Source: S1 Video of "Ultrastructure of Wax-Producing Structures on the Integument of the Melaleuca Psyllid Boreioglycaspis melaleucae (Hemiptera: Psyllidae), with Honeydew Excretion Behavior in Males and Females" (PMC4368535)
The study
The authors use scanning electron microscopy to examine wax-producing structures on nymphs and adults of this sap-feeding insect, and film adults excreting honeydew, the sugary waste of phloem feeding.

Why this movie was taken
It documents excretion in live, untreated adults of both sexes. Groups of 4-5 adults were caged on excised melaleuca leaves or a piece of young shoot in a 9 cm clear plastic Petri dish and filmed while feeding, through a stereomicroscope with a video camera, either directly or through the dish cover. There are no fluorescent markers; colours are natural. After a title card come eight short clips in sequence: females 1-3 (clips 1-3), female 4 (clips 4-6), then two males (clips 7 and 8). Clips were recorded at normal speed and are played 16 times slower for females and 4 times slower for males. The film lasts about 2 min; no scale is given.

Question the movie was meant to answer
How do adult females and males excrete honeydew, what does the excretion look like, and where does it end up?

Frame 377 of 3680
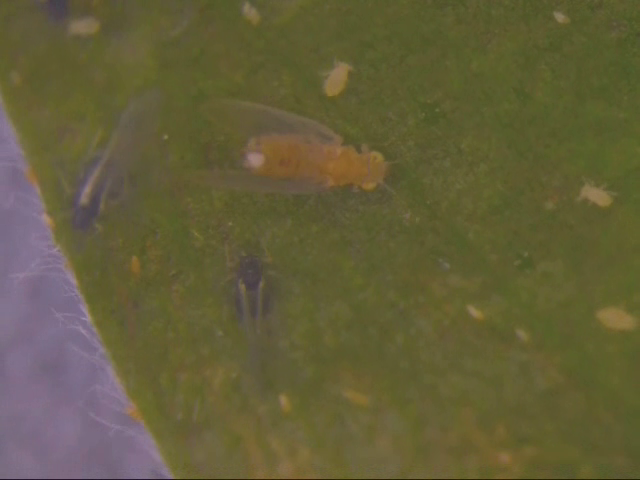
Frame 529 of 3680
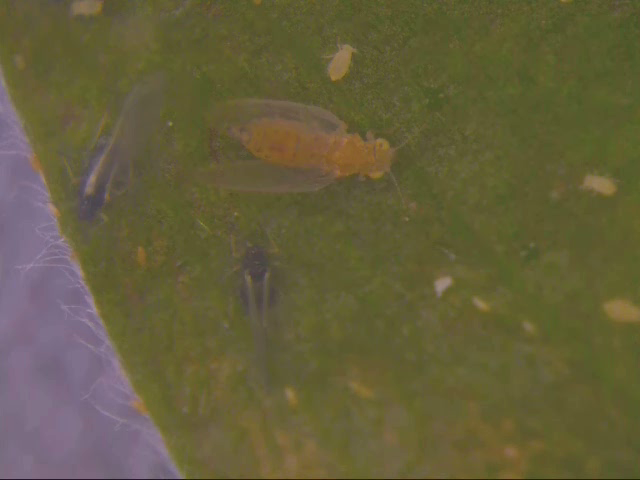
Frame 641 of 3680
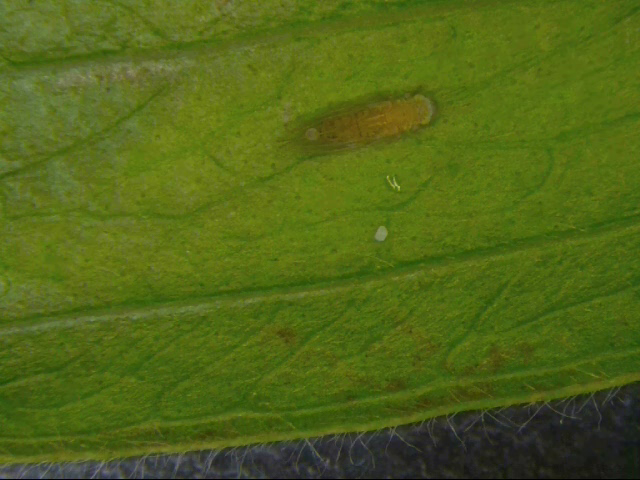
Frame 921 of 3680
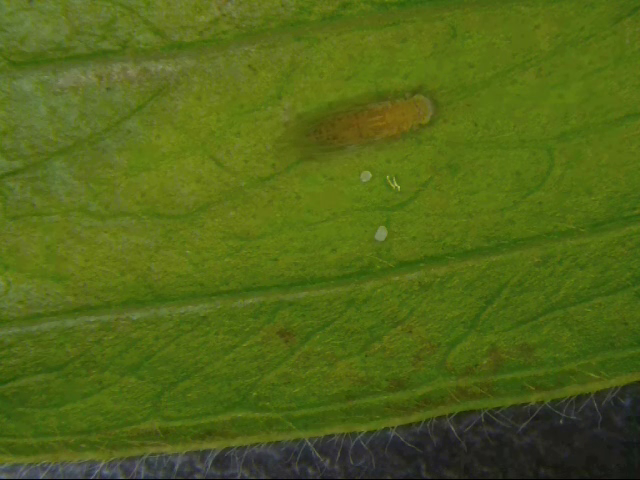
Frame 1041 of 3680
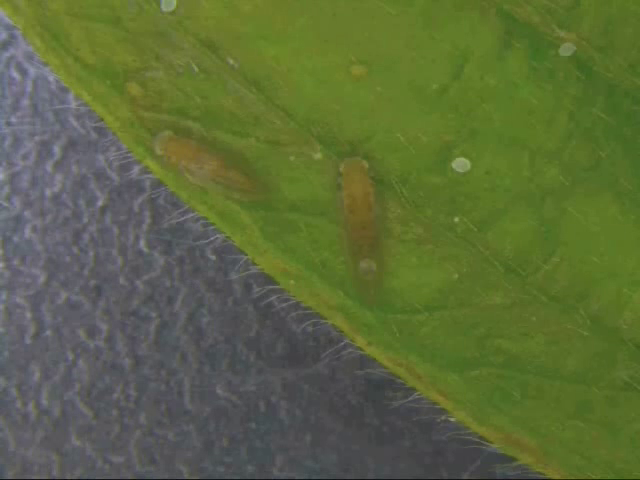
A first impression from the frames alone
The abdomen is in two different postures just after launch, suggesting more than one throwing mechanism. Seen: in females 1 and 3 the abdomen is fully extended with a bare tip in the first image after the pellet leaves. After female 4's second and third throws the empty tip stays drawn in and exposed for about 0.1-0.15 s of real time before it extends. Inference: an extending thrust may drive the first kind, while a tip flick, a very fast out-and-back stroke or an anal squeeze may drive the second. The drawn-in throws were also the longest, so slow re-extension is not needed to power them. The roughly 30 ms sampling could hide a fast out-and-back stroke.

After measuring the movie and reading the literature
Psyllid abdomen draws in again after throwing honeydew
In four of six filmed throws, a female psyllid's abdomen straightened as the honeydew ball left and then drew in again, so the two post-throw postures the first reader noticed do not by themselves show two ways of throwing.

What could not be tested comes first: images are about 33 ms apart and taken from above, so the launch stroke is not resolved in any of the six female throws, and shortening cannot be told from tilting. No mechanism is shown here.

The first reader saw an extended, bare abdomen just after launch in females 1 and 3 and a drawn-in, exposed tip after female 4's second and third throws, and inferred two throwing mechanisms. I followed the spacing of the dark abdominal bands relative to rest.

In four of six throws, from three of four females (2, 3, and 4 in throws 2 and 3), the order is the same. The loaded abdomen draws in to 0.76-0.84 of rest spacing, re-extends as the ball leaves (0.95-1.01 in the first empty image), draws in again to 0.84-0.88 after 73-190 ms, and then lengthens again. A neighbour that was not excreting never fell below 0.95. The female 3 trace was rerun with a proper template and held in six of six settings. The second draw-in is visible in the images.

So female 4's tip is extended, not drawn in, when the ball has just gone, and female 3 draws in later just as female 4 does. The reader's contrast between these two is one of stage and timing. The exposed tip for 0.1-0.15 s is real, and those two throws were the longest, at about 2.3 and 2.4 body-plus-wing lengths, female 3 close at 2.1.

Two throws do not fit. Female 1 re-extends but shows no second draw-in before her clip ends, about 0.15 s after launch. In female 4's throw 1 the loaded abdomen draws in twice (0.84, then 0.80), returns to rest with the ball parked, and the ball leaves as spacing falls to 0.96, with only a small dip to 0.93. This throw may well use another route, but it is not one the reader named, and the paper already describes it: in some cases the ball is held between the wings and then struck by a fast upward thrust (Fig 7; Figs 1 and 4 show anatomy only). Citrus psyllid females are described likewise (PMC3677883).

What is left as new is small: a second draw-in after the ball has gone, in four of six throws, not mentioned in the passages read. That it is the second half of a fixed two-stroke programme is a guess (about 0.17), weakened by female 1, by the extra draw-in in female 4's throw 1, and by female 3's longer interval. Side-on high-speed film of parked and unparked throws would decide it.

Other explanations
1. The reader's split (F1/F3 thrust; F4 throws 2, 3 flick or squeeze). For: F1 shows no second draw-in; F4 throws 2, 3 went farthest. Against: F3 has the second draw-in, and F4's first empty images are extended. About 0.1.
2. A different split: direct launch during re-extension (4 of 6) versus parked ball, then strike (F4 throw 1, 1 of 6). For; spacing falls, not rises, at that launch; the paper describes a held ball. Against: n = 1. About 0.6 that the difference is real; already in the source, and it means more than one route may exist, just not the split proposed.
3. A hidden sub-33 ms upward stroke in every throw, as the authors state. Not excluded in any of 6; about 0.35; compatible with the main reading.
4. Anal squeeze: no evidence, opening not resolved; about 0.03.
5. Tilt or compression making the second draw-in. Compression unlikely (flat neighbour; bands and anal ring visibly change), though F4 throw 2 updates only every 35-40 movie frames. Tilt instead of shortening cannot be excluded; it would change the name of the movement, not its presence. About 0.05 that no movement occurs.
6. The second draw-in is not linked to launch but a general repeat of the loaded draw-in: F4 throw 1 had a full draw-in with no launch following it. About 0.3.

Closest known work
Nearest besides the source: PMC3677883 (opened by keyword), Asian citrus psyllid females bend the abdomen slightly down, push the pellet through the wings, hold it, bend down again, then thrust it up and sideways. Same multi-step throw; no post-launch movement in the passages read. PMC4368535 (source, opened): same, with the held ball only 'in some cases'. PMC9975225 (opened by keyword): sharpshooter stylus catapult with three phases; different organ and liquid droplets. Left as new: only the second draw-in after the ball has gone (4 of 6 throws) and its timing. Searches: checks.

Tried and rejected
F4 tips 'never extended' at launch: rejected, 0.97-0.99 in the first empty image. A rule that every throw has two draw-ins: rejected by F1 and F4 throw 1. My earlier statement that 5 of 6 throws show the draw-in: narrowed to 4 of 6. F3 values in a check: discarded (template out of range) and replaced by a check. F1 on a fixed axis failed because of camera motion; head registration gave a usable post-launch trace only. Males: only male 1 viewed, not used as a control. Throw length against stroke size: not tested, n too small, no scale.

